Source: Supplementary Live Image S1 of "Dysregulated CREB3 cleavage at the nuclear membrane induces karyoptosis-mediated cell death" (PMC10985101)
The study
The authors put different forms of CREB3, a membrane-anchored transcription factor, into cultured cancer cells and examine the nucleus and the fate of the cells. The forms include full-length CREB3 (CREB3-FL) and its cleaved form without the membrane anchor (CREB3-CF); mock cells are the control.

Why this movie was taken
It is one of three live recordings of human SK-MEL-2 melanoma cells stably expressing mock, CREB3-FL or CREB3-CF. The file does not say which line is shown; mock is likely from the order of listing, but this is unsure. Imaging is by holotomography (Tomocube HT-X1, 532 nm), with no fluorescent marker: grey level reports refractive index, brighter meaning higher. Single panel, labelled XY. The last frame is stamped 289/289, 12:00:00, so about 2.5 min per time point if evenly spaced from zero; the first frame has no clock. Many frames in the file are repeats. Scale bar at lower right, apparently 6 µm (hard to read).

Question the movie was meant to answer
How do the nuclei and the cells as a whole look over the recording, and do they change?

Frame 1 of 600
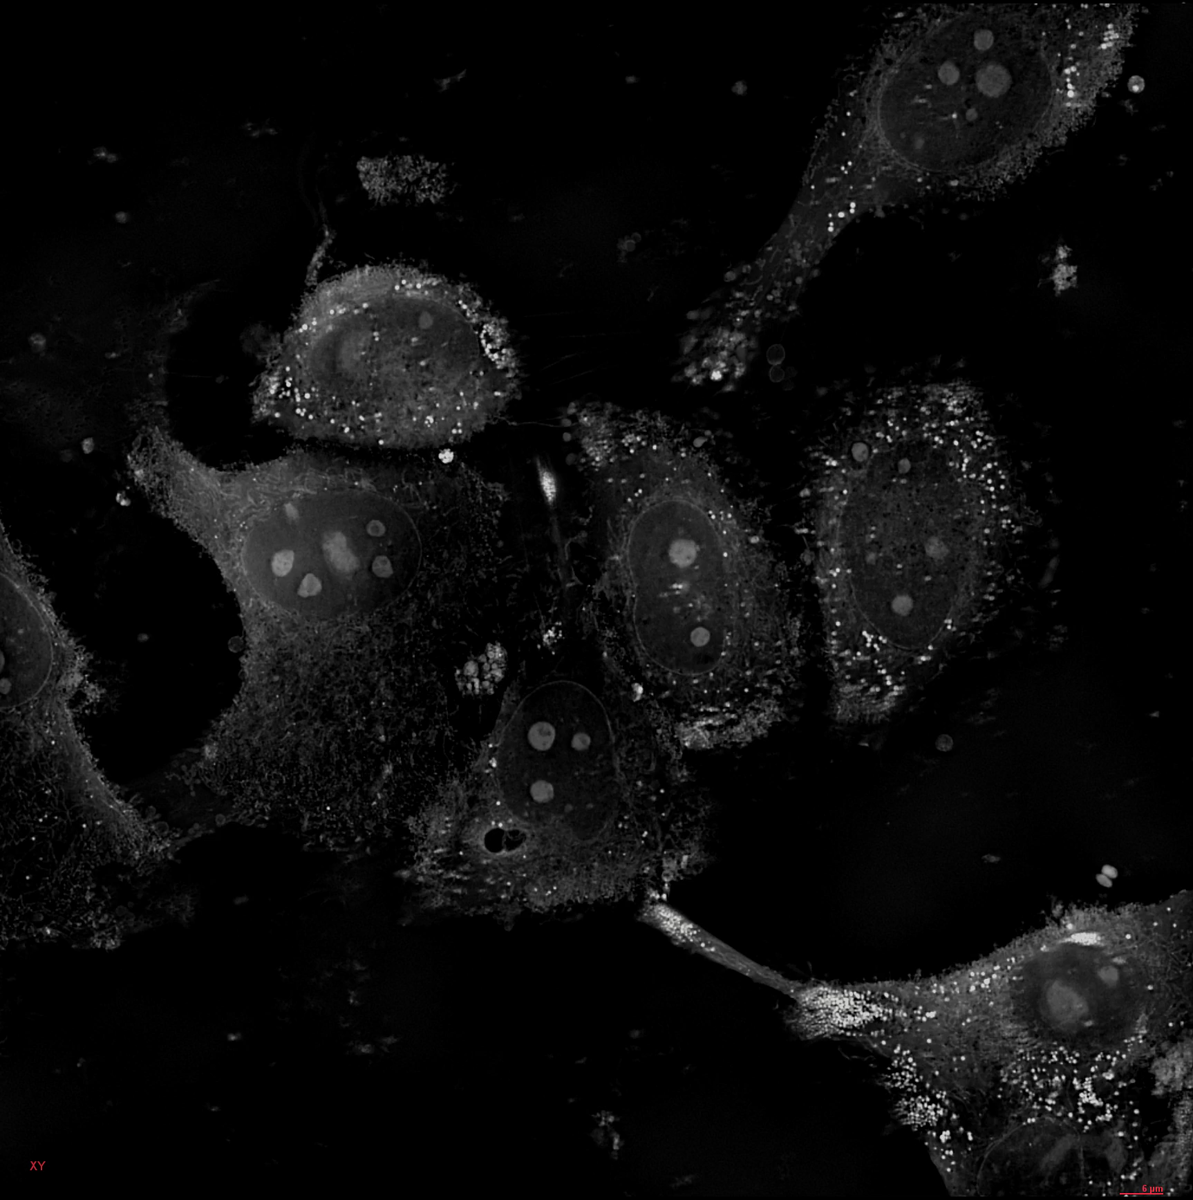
These are adherent human melanoma cells, apparently all in interphase, with nuclei that look intact at the start. Refractive index tracks dry mass, so each nucleus shows a thin, continuous envelope around rather even, low-density nucleoplasm, and the protein- and RNA-rich nucleoli, where ribosomes are made, stand out as two to five dense bodies. Around the nucleus, the broadly spread cell carries a mesh of fine threads that are probably mostly mitochondria. The very dense granules in its neighbours are probably lipid droplets, perhaps with lysosomes or melanosomes; no label separates them. Beside one nucleus, two watery vacuoles exclude dense material, possibly macropinosomes.

CREB3 is normally anchored in the ER membrane, which is continuous with the nuclear envelope. In other work, proteolysis in the Golgi frees its N-terminal part to enter the nucleus and drive transcription. The experiment asks whether full-length or pre-cleaved CREB3 alters the nucleus or the cell's fate; this line may be the mock control, but that is unconfirmed.

Cell states already vary: some are flat, one is compact and denser, and a granule-filled process bridges two cells. I see no condensed mitotic chromosomes, nuclear fragmentation or envelope rupture in this optical section.

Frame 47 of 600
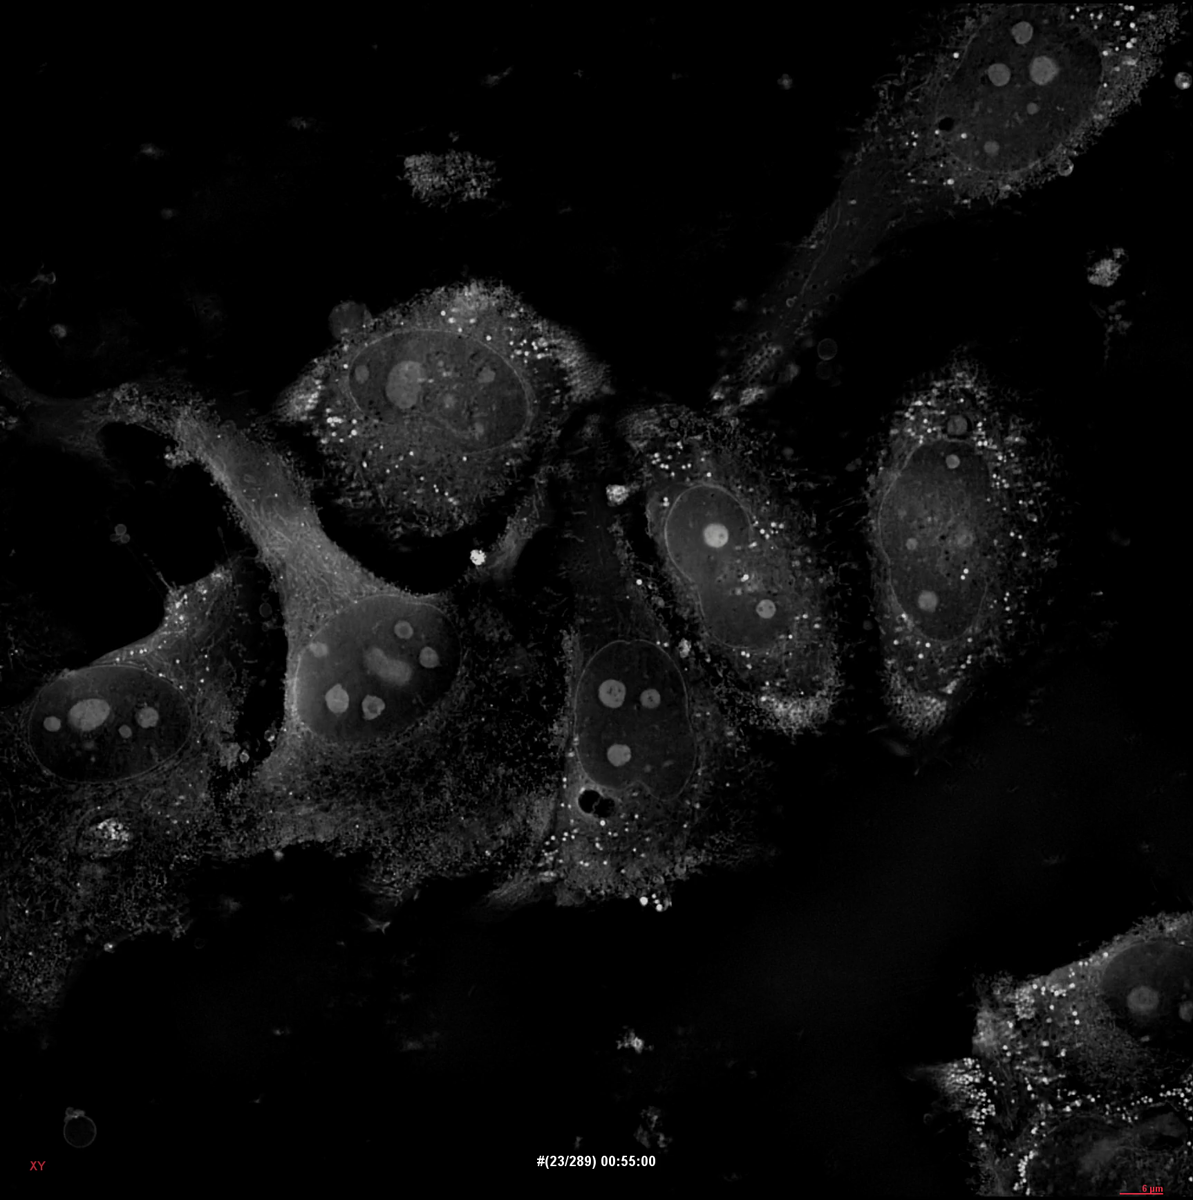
The cells are migrating, and their nuclei travel and deform without breaking. After allowing for a sideways drift shared by the debris, the large flat cell has carried its nucleus away from the compact neighbour, roughly two thirds of a nuclear length in 55 minutes. Its nucleoli keep their pattern while turning together by about 25–30°, so the whole nucleus rotates, probably through cytoskeletal pulling on the envelope. The cytoplasm left behind narrows into a streaked process, suggesting aligned filaments under tension.

The "bridge" was better read as a long tail: it separated early from the neighbour and was drawn back into its own cell. The cell entering beside the large one likewise shortens a thin process, consistent with adhesions releasing and actomyosin contracting.

The compact cell has flattened, showing a folded envelope and a large nucleolus, partly perhaps by a focus change. The central nucleus is now notched, but all visible envelopes remain continuous. The paired vacuoles persist, so they are not brief macropinosomes.

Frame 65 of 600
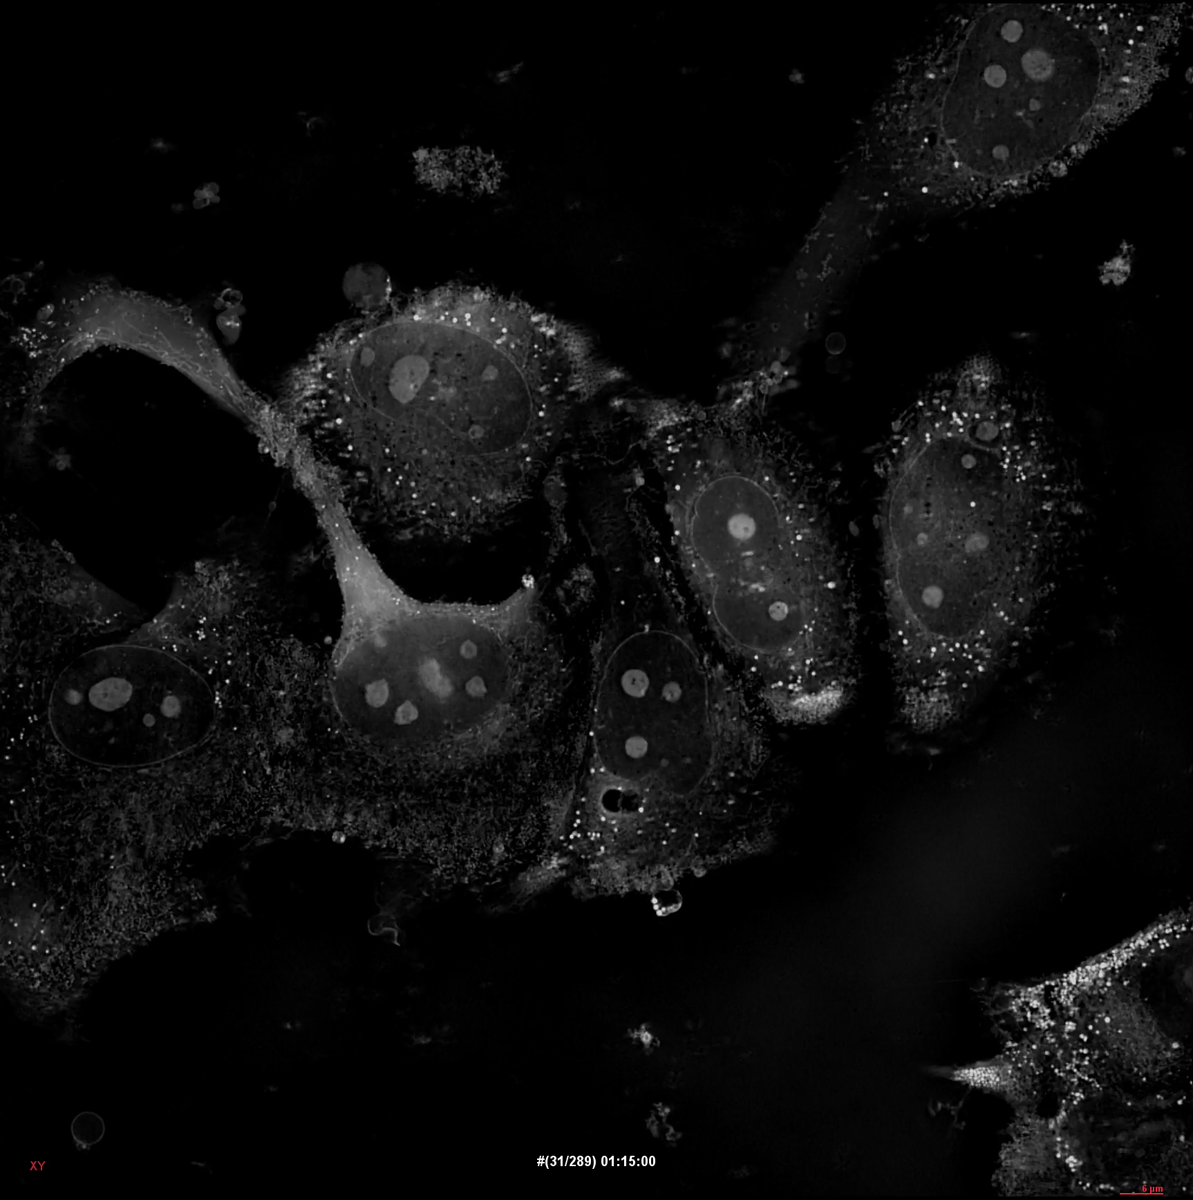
The large flat cell keeps pulling forward, and the process behind it narrows from a broad band into a thin, dense cord with a rough surface near its middle. Its far end stays spread, with thread-like organelles inside, so this is probably a trailing process still held by adhesions while the body advances. The thin neck shows no visible break. Beside the nucleus, the cell margin bows inward between the cord and a new corner, a shape typical of a contractile edge strung between adhesions.

Its nucleus rocks rather than turning steadily: the nucleoli swing together by roughly 25–30° until about 01:05, then back by some 50° by 01:15, as the nuclear long axis reorients and the nucleus moves about a quarter of its length. This suggests shifting forces from actin or microtubule motors, with the nuclear interior largely moving as a unit.

The left neighbour closes the cleft between them, perhaps overlapping it. The notched nucleus keeps its waist, and I see no envelope rupture or condensed chromosomes.

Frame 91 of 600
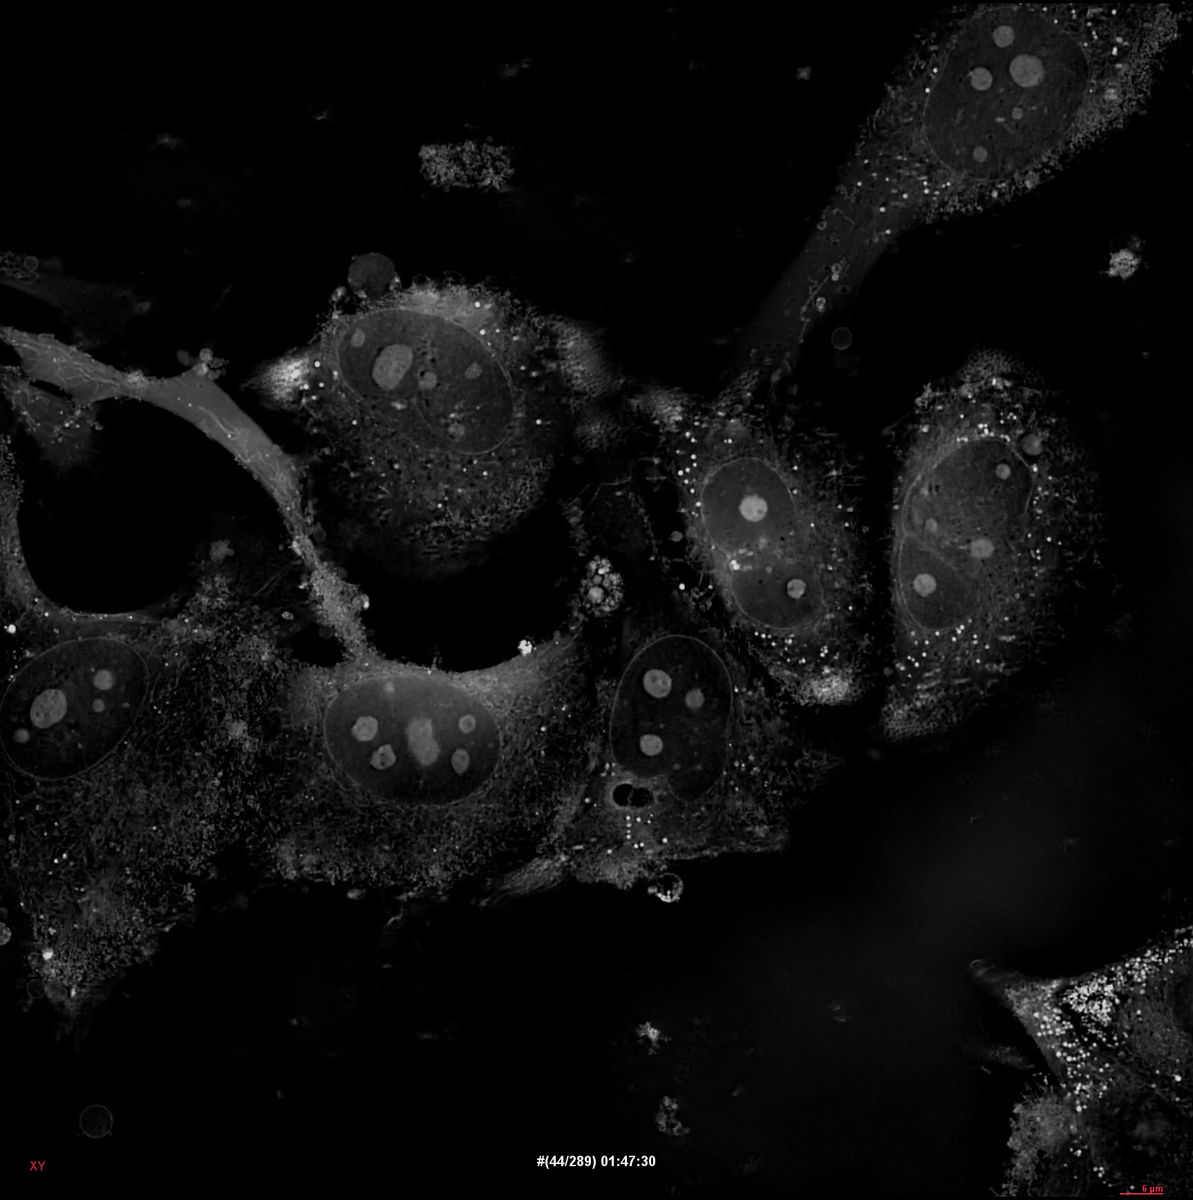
The cord is not simply a tail being thinned: cytoplasm is being redistributed along it. Its rough, narrow waist starts near the middle and lies close to the cell body by 01:32. A swelling then occupies the former neck, and another constriction appears farther out before the root narrows again. Local cortical contraction squeezing cytoplasm is a likely cause. The far end also moves outward and leaves the field, which weakens my view of it as a passively anchored tail; it may be protruding and stretching the cord. The cord remains continuous where visible.

The large cell's nucleus moves away from the cord by about a third of its length and turns 20–25°. The left neighbour's moves the other way and turns roughly 40° in the opposite sense, so each nucleus is probably driven by its own cell's cytoskeleton.

The compact cell gains a dense, persistent edge fringe facing the cord, probably ruffling. The rightmost nucleus shows an oblique crease, perhaps an envelope infolding or a change in optical section, but no visible rupture.

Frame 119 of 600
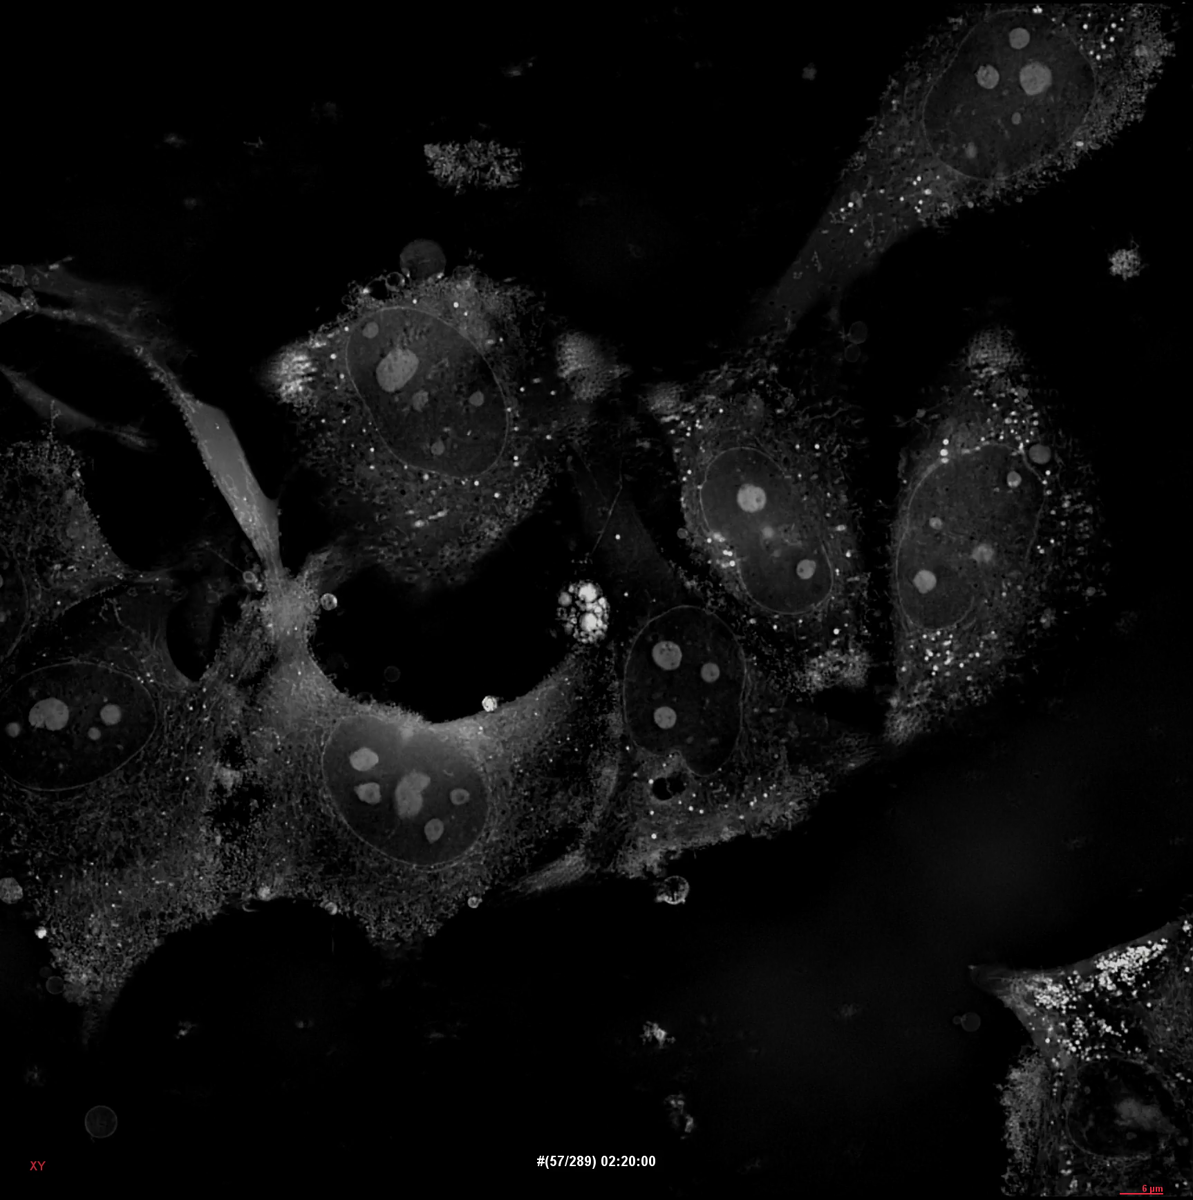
The large flat cell is polarising away from its cord. Its curved, cord-side edge retracts and its nucleus follows by about a quarter of a nuclear length, while the opposite margin spreads outward, as expected if actomyosin contracts the rear and actin drives the front. The cord's root thickens steadily, and by 02:10 cytoplasm gathers there in a rough node, which later shows fine filaments facing the compact cell. Farther out, a smooth, dense bulge shifts toward the body as the strand beyond it thins. Cytoplasm is therefore probably draining back along a still continuous process, which favours a retracting tail over the stretching by a protruding far end that I suggested earlier.

The left neighbour is separating locally, opening a gap beside the node, while another cell advances into the space behind it. Both nuclei now turn about 25° in the same sense, so their earlier counter-rotation was not a lasting pattern.

The rightmost nucleus loses its crease, and the central nucleus's waist softens. These were reversible folds or changes in optical section; the visible envelopes remain continuous.

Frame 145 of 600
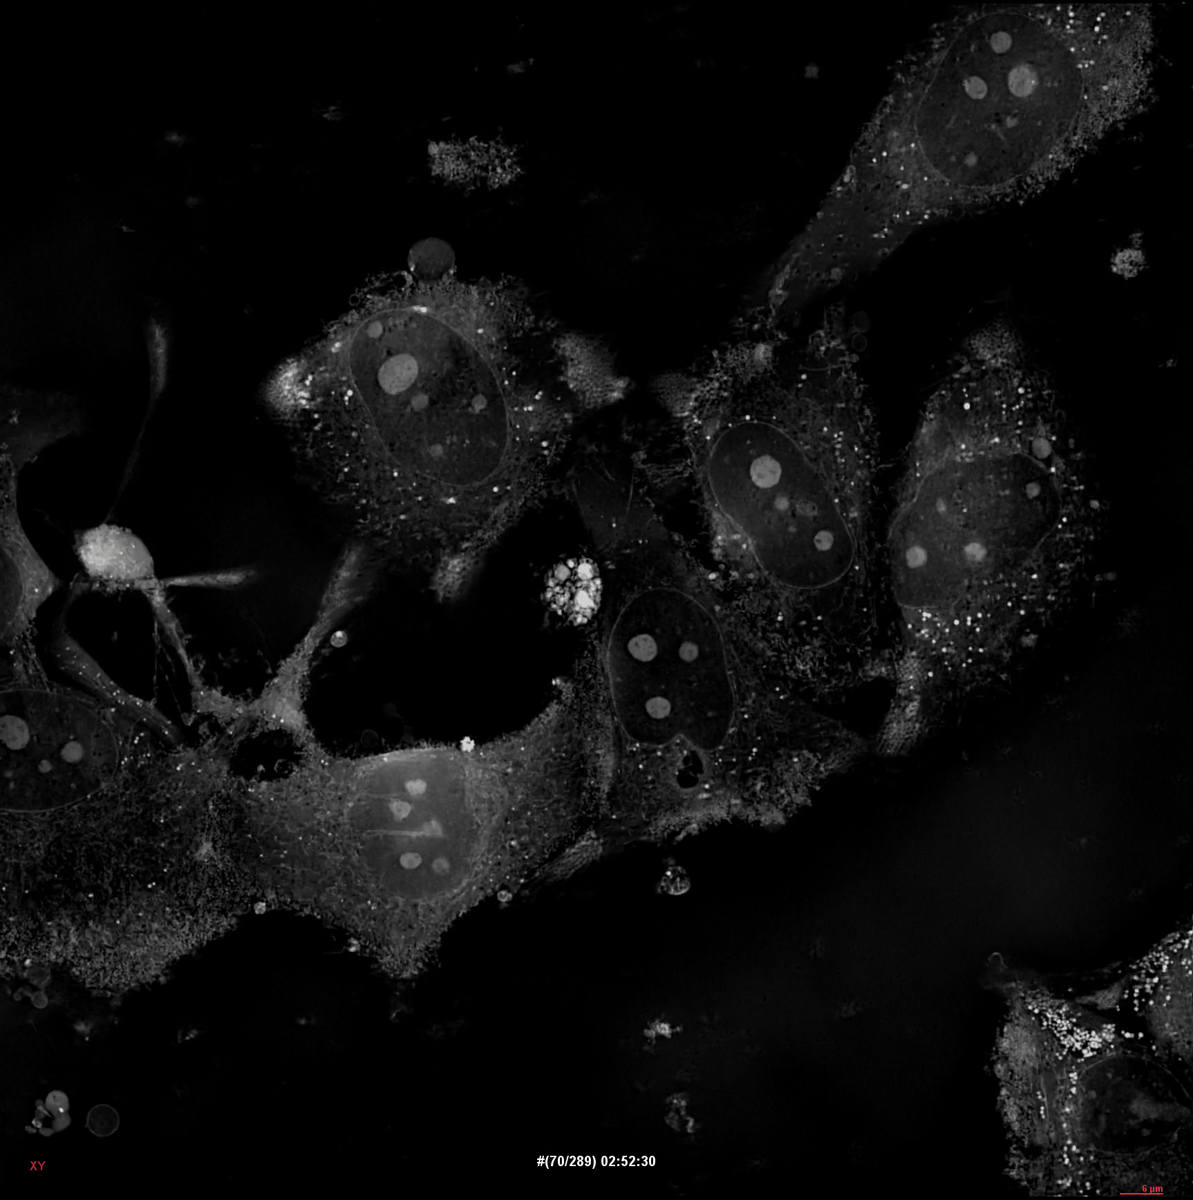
The large cell's process is losing its outer hold and recoiling, piling cytoplasm into a dense ball. The mid-cord bulge first shifts outward, so I was too quick to read it as draining steadily toward the body. By 02:42 the swelling lies far out on a thin, rough strand; in the next ten minutes it swings back by about one nuclear length and rounds up, trailing thin fibres. Released adhesions, with elastic and actomyosin recoil, fit this speed. No nucleus is visible in the ball, so it is probably a cytoplasmic swelling rather than a dividing or dying cell.

The node remodels too: gaps open on its body side, while its fringe lengthens into a process toward the compact cell.

The large cell's nucleus turns about 40° with its nucleoli. A new straight streak crosses it, possibly an envelope fold or a reconstruction seam. The vacuoles now nestle in their neighbouring nucleus's notch, probably indenting it. I see no rupture or fragmentation.

